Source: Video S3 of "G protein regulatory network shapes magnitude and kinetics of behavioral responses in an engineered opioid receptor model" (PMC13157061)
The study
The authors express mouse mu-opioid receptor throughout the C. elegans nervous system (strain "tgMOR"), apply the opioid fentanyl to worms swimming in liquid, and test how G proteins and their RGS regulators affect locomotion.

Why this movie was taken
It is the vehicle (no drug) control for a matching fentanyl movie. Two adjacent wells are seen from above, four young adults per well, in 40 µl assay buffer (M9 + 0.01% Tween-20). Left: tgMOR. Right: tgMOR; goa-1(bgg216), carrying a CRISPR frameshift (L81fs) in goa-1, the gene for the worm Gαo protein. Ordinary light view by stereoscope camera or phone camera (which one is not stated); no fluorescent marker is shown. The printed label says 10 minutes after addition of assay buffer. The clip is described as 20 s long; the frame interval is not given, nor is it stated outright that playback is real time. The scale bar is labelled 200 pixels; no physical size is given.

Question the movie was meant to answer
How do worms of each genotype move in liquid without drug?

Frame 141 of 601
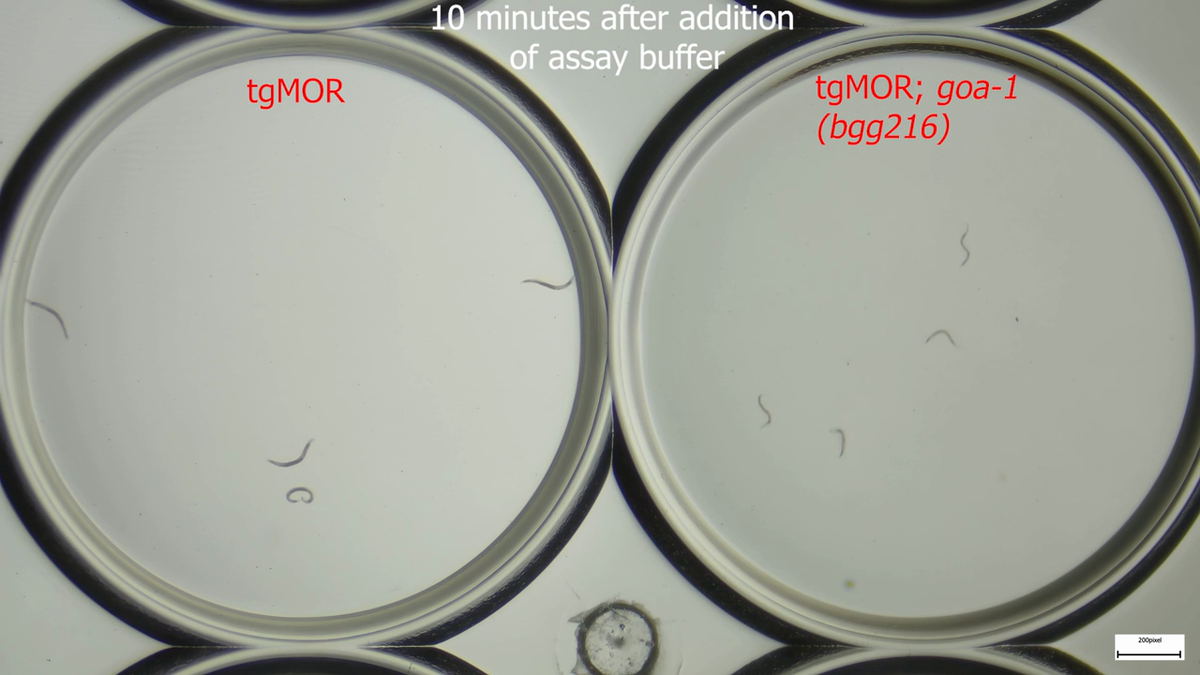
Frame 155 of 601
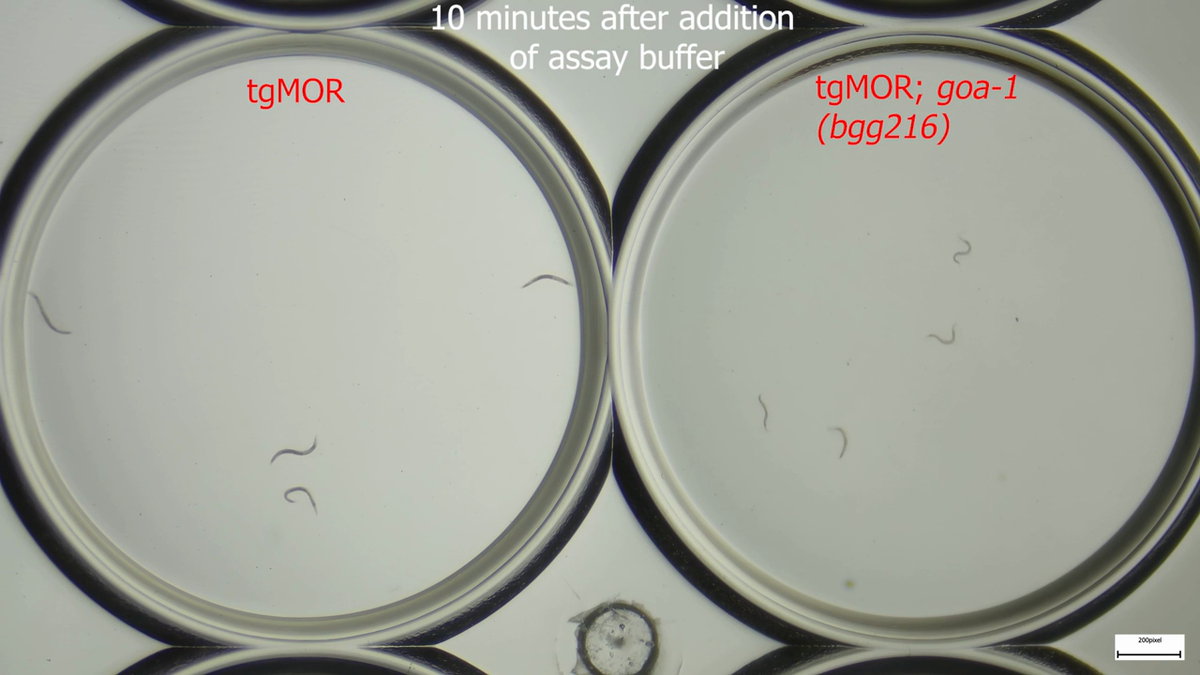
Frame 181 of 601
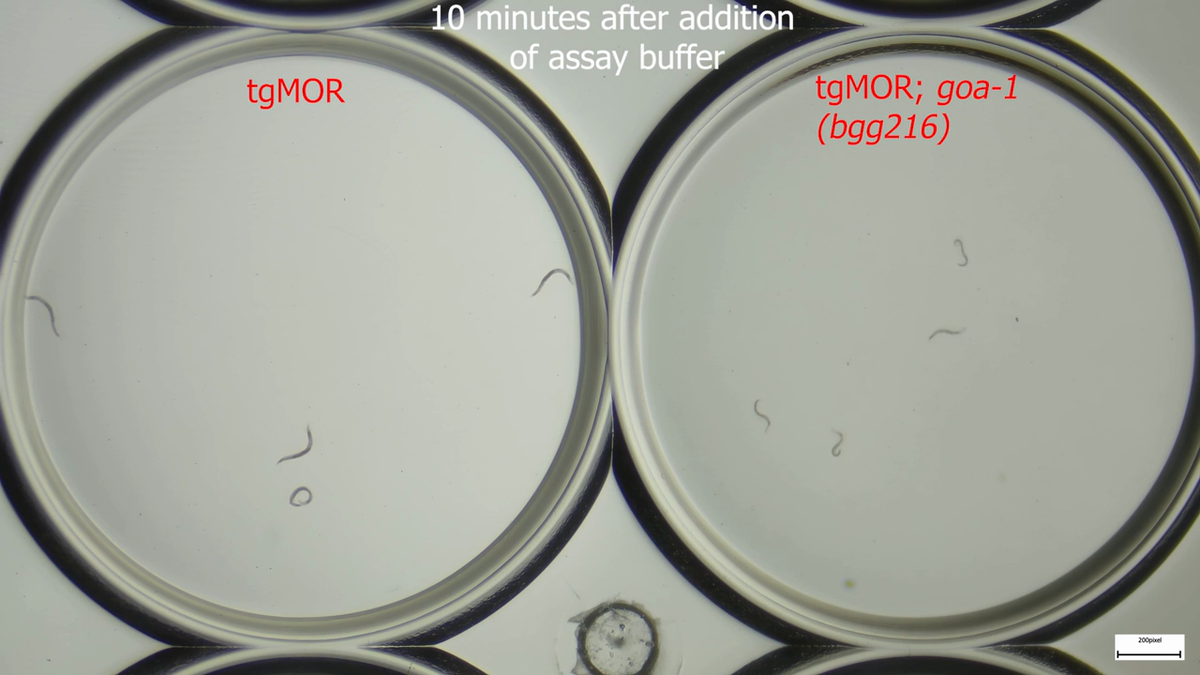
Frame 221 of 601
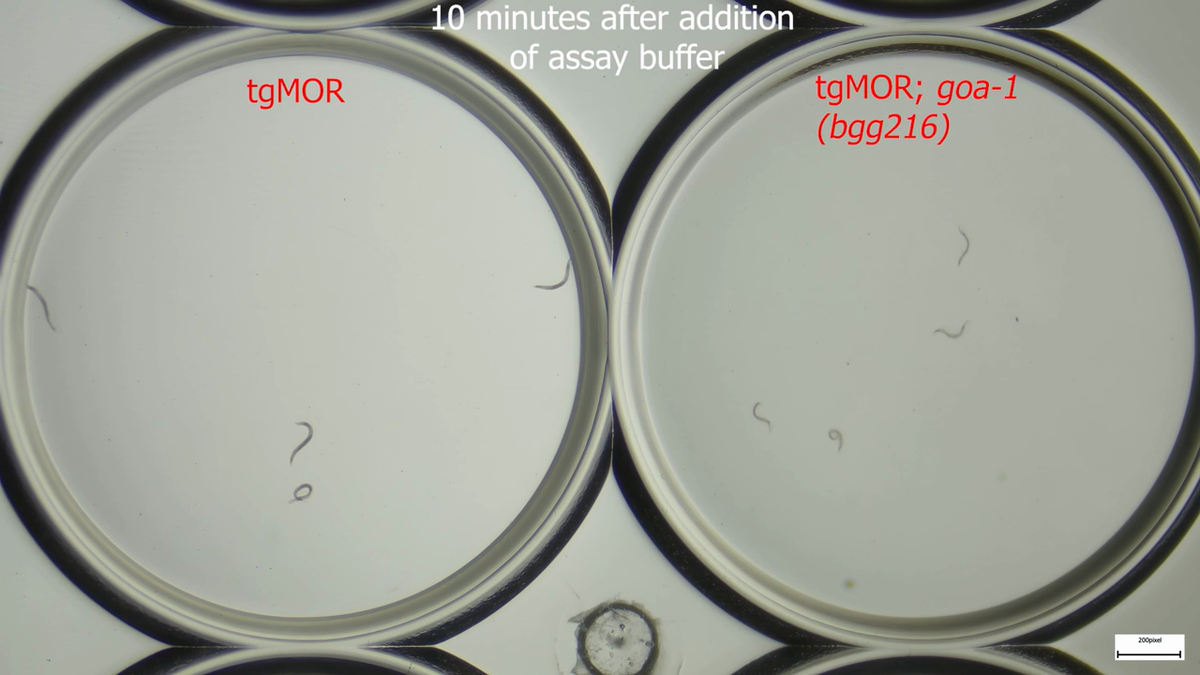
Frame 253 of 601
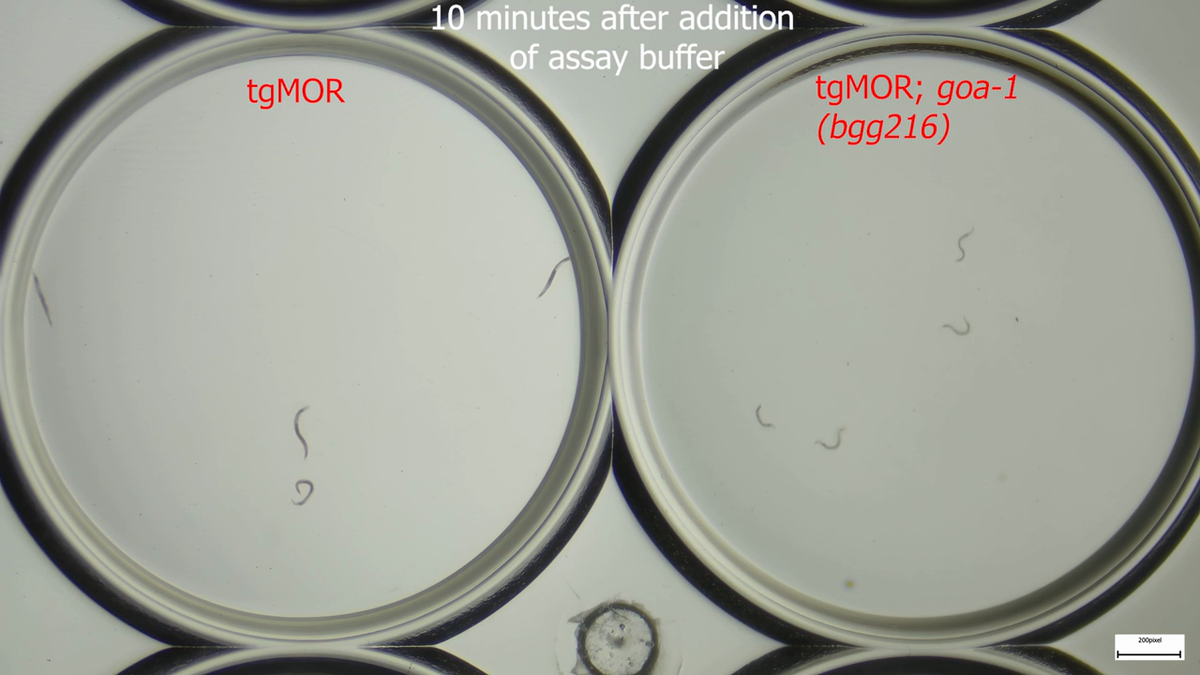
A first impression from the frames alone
Waveform changes with direction: tight, short bends when backing, long shallow bends when going forward. Seen: during backward runs the uppermost worm fits several tight bends into its body, then opens into a long swimmer-like curve once bends enter from the leading end. The central worm is tightly sinuous at about 412-446 and much more open at 481-498 after its turn. Known: short, deep bends resemble crawling, while long, shallow bends are typical of swimming. Inference: goa-1 worms may use a crawl-like gait for backward movement and a swim-like gait for forward movement in the same liquid, so direction and gait could be switched together. Excess drive to backward motor neurons could also raise curvature without any gait change.

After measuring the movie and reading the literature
Some swimming worms bend deeper when backing
In three of the four goa-1 mutant worms that could be compared in both directions, backward swimming used deeper and usually slower bends than ordinary forward swimming, but one goa-1 worm did not show this, and two single worms that still have the gene (one egl-10 mutant, one given fentanyl) did.

The tests that matter most could not be run. No drug-free tgMOR worm was seen to reverse in a measurable way, and no neuron was imaged. Cause and mechanism are therefore untested.

What is seen: in three of four goa-1 worms that could be fitted in both directions, backing is deeper and has more waves per body than most forward swimming. I traced centrelines and took the paler end as the head, which agrees with travel. The top worm backs three times, with mean curvature 4.9-5.6 against 1.8-3.7 forward, and 1.05-1.20 waves against 0.85-1.00; shorter windows overlap. The central worm backs once (5.4 and 1.25 waves, against 3.0-3.3 and 0.80-0.95 before). A goa-1 worm in fentanyl gives 5.2 and 5.9 against 2.5-3.2 in four earlier forward bouts. The bouts were chosen by eye.

Several results go against a direction-linked gait. The left goa-1 worm backs with 0.90 waves and curvature 3.2, against 0.95 and 3.4 forward. One backward bout of the bottom worm is deep but has only 0.85 waves. After its turn the central worm is shallower, yet fits 1.35 waves, so it did not open into a longer wave. The fentanyl-treated goa-1 worm has forward bouts as tight as its backing (5.5 with 1.30 waves; 4.0 with 0.95).

Deeper, slower backing also occurs with GOA-1 present. An egl-10 worm in buffer backs at 3.1-3.5 and 0.4-0.7 Hz, against 2.0-2.5 and 1.5-1.7 Hz, though its reversal starts shallow and its deepest bends come in the later turn. A tgMOR worm in fentanyl backs at 4.0-4.5 and 0.7-0.9 Hz, against 2.5-2.7 and 1.3-1.6 Hz. Neither shows a clear gain in waves per body. Each is a single worm, one mutant and one drugged.

The simplest reading is that brief backward swimming, or the reversal-and-turn episode around it, is often deep and slow, and is not peculiar to goa-1. A goa-1-specific shortening of the wave remains possible but weak.

The source paper's text, Figure 2 and supplement text report speed and size; I found nothing on waveform or direction. The Figure S2 and Figure 3 images were not opened. CeleST, the nearest paper opened, already shows brief backward swimming in wild type, and goa-1 mutants are known to reverse often, bend deeply and coil on agar. What is left as new is a small within-worm comparison by direction.

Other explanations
1) Deep-bend state around reversal-plus-turn episodes, not direction itself (about 25%). For: S4 G1 forward bouts between and after reversals are tight (441-465: 1.30 waves, |K| 5.5; 531-570: 0.95, 4.0); the central worm stays at 1.35 waves after its turn; in the egl-10 worm the deepest bends (4.9-6.1) come in the turn at 331-379, after backing. Against: the top worm is shallow (2.8-2.9) in forward bouts between reversals.
2) goa-1-specific crawl-like gait when backing (about 10%). For: more waves per body in 3 of 4 goa-1 worms (top, central; S4 G1 0.85-1.00 against 0.60-0.75 in four early forward bouts), not in tgMOR S6 (0.50-0.60 against 0.55-0.70) nor clearly in egl-10 (0.70-0.90 against 0.70-0.85). Against: left goa-1 worm 0.90 against 0.95; bottom worm 0.85 in one backward bout; S4 G1 later forward bouts 1.30 and 0.95 match or exceed its backing; no discrete frequency jump.
3) General excess drive from goa-1 loss deepening all bends (about 5%). Against: forward |K| of goa-1 top worm (1.8-3.7) is close to tgMOR (1.5-2.7).
4) Artefact (about 5%): bout choice, end swaps, coils, out-of-plane tilt. Looped frames were excluded. No kept frame pair is identical (mean differences at least about 0.06), though some early pairs are nearly so. Tilt was not tested.

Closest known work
Nearest opened: PMC4102393 (CeleST, passages): wild-type worms briefly swim backward (about 15% of 30 s trials, 1-2% of time), the tail starting the wave, with negative attenuation noted in reverse swimming. Same: tail-started backward swim bouts and a changed bend profile. Left as new: depth, frequency and waves per body compared by direction within worms, including goa-1.
PMC8947233 (passages opened): goa-1 mutants on agar reverse more, bend deeper and coil. Differs: not in liquid, not split by direction.
PMC10939432 (passages opened): swim postures; no direction comparison found.
Abstract only, not opened: PMC5780044 (separate forward and backward oscillators), PMC4277086 (long fast waves in thin fluid, shorter slower on agar), PMC6062986 (backing coupled to omega turns).

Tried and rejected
Sustained backward swimming of the top worm at 300-600: rejected, tracker end swap. In S4 the touching goa-1 worms merge in forward and backward tracking; only G1 was used, and the G2 stretch 521-600 gave no direction (f 0.0, R2 0.37). The coiled tgMOR worm and most of the bottom goa-1 worm: unusable. tgMOR worms in S3 and S5: no validated reversal; slope changes follow coils or contacts. W_left is labelled BACK in a check because its paler end is its trailing end; it moves toward the end that starts the wave, so it is forward. One W_right window labelled BACK was likewise not accepted as a reversal. My first report said the left goa-1 worm gave no usable comparison; a check does give one, against the claim, and it is now included.

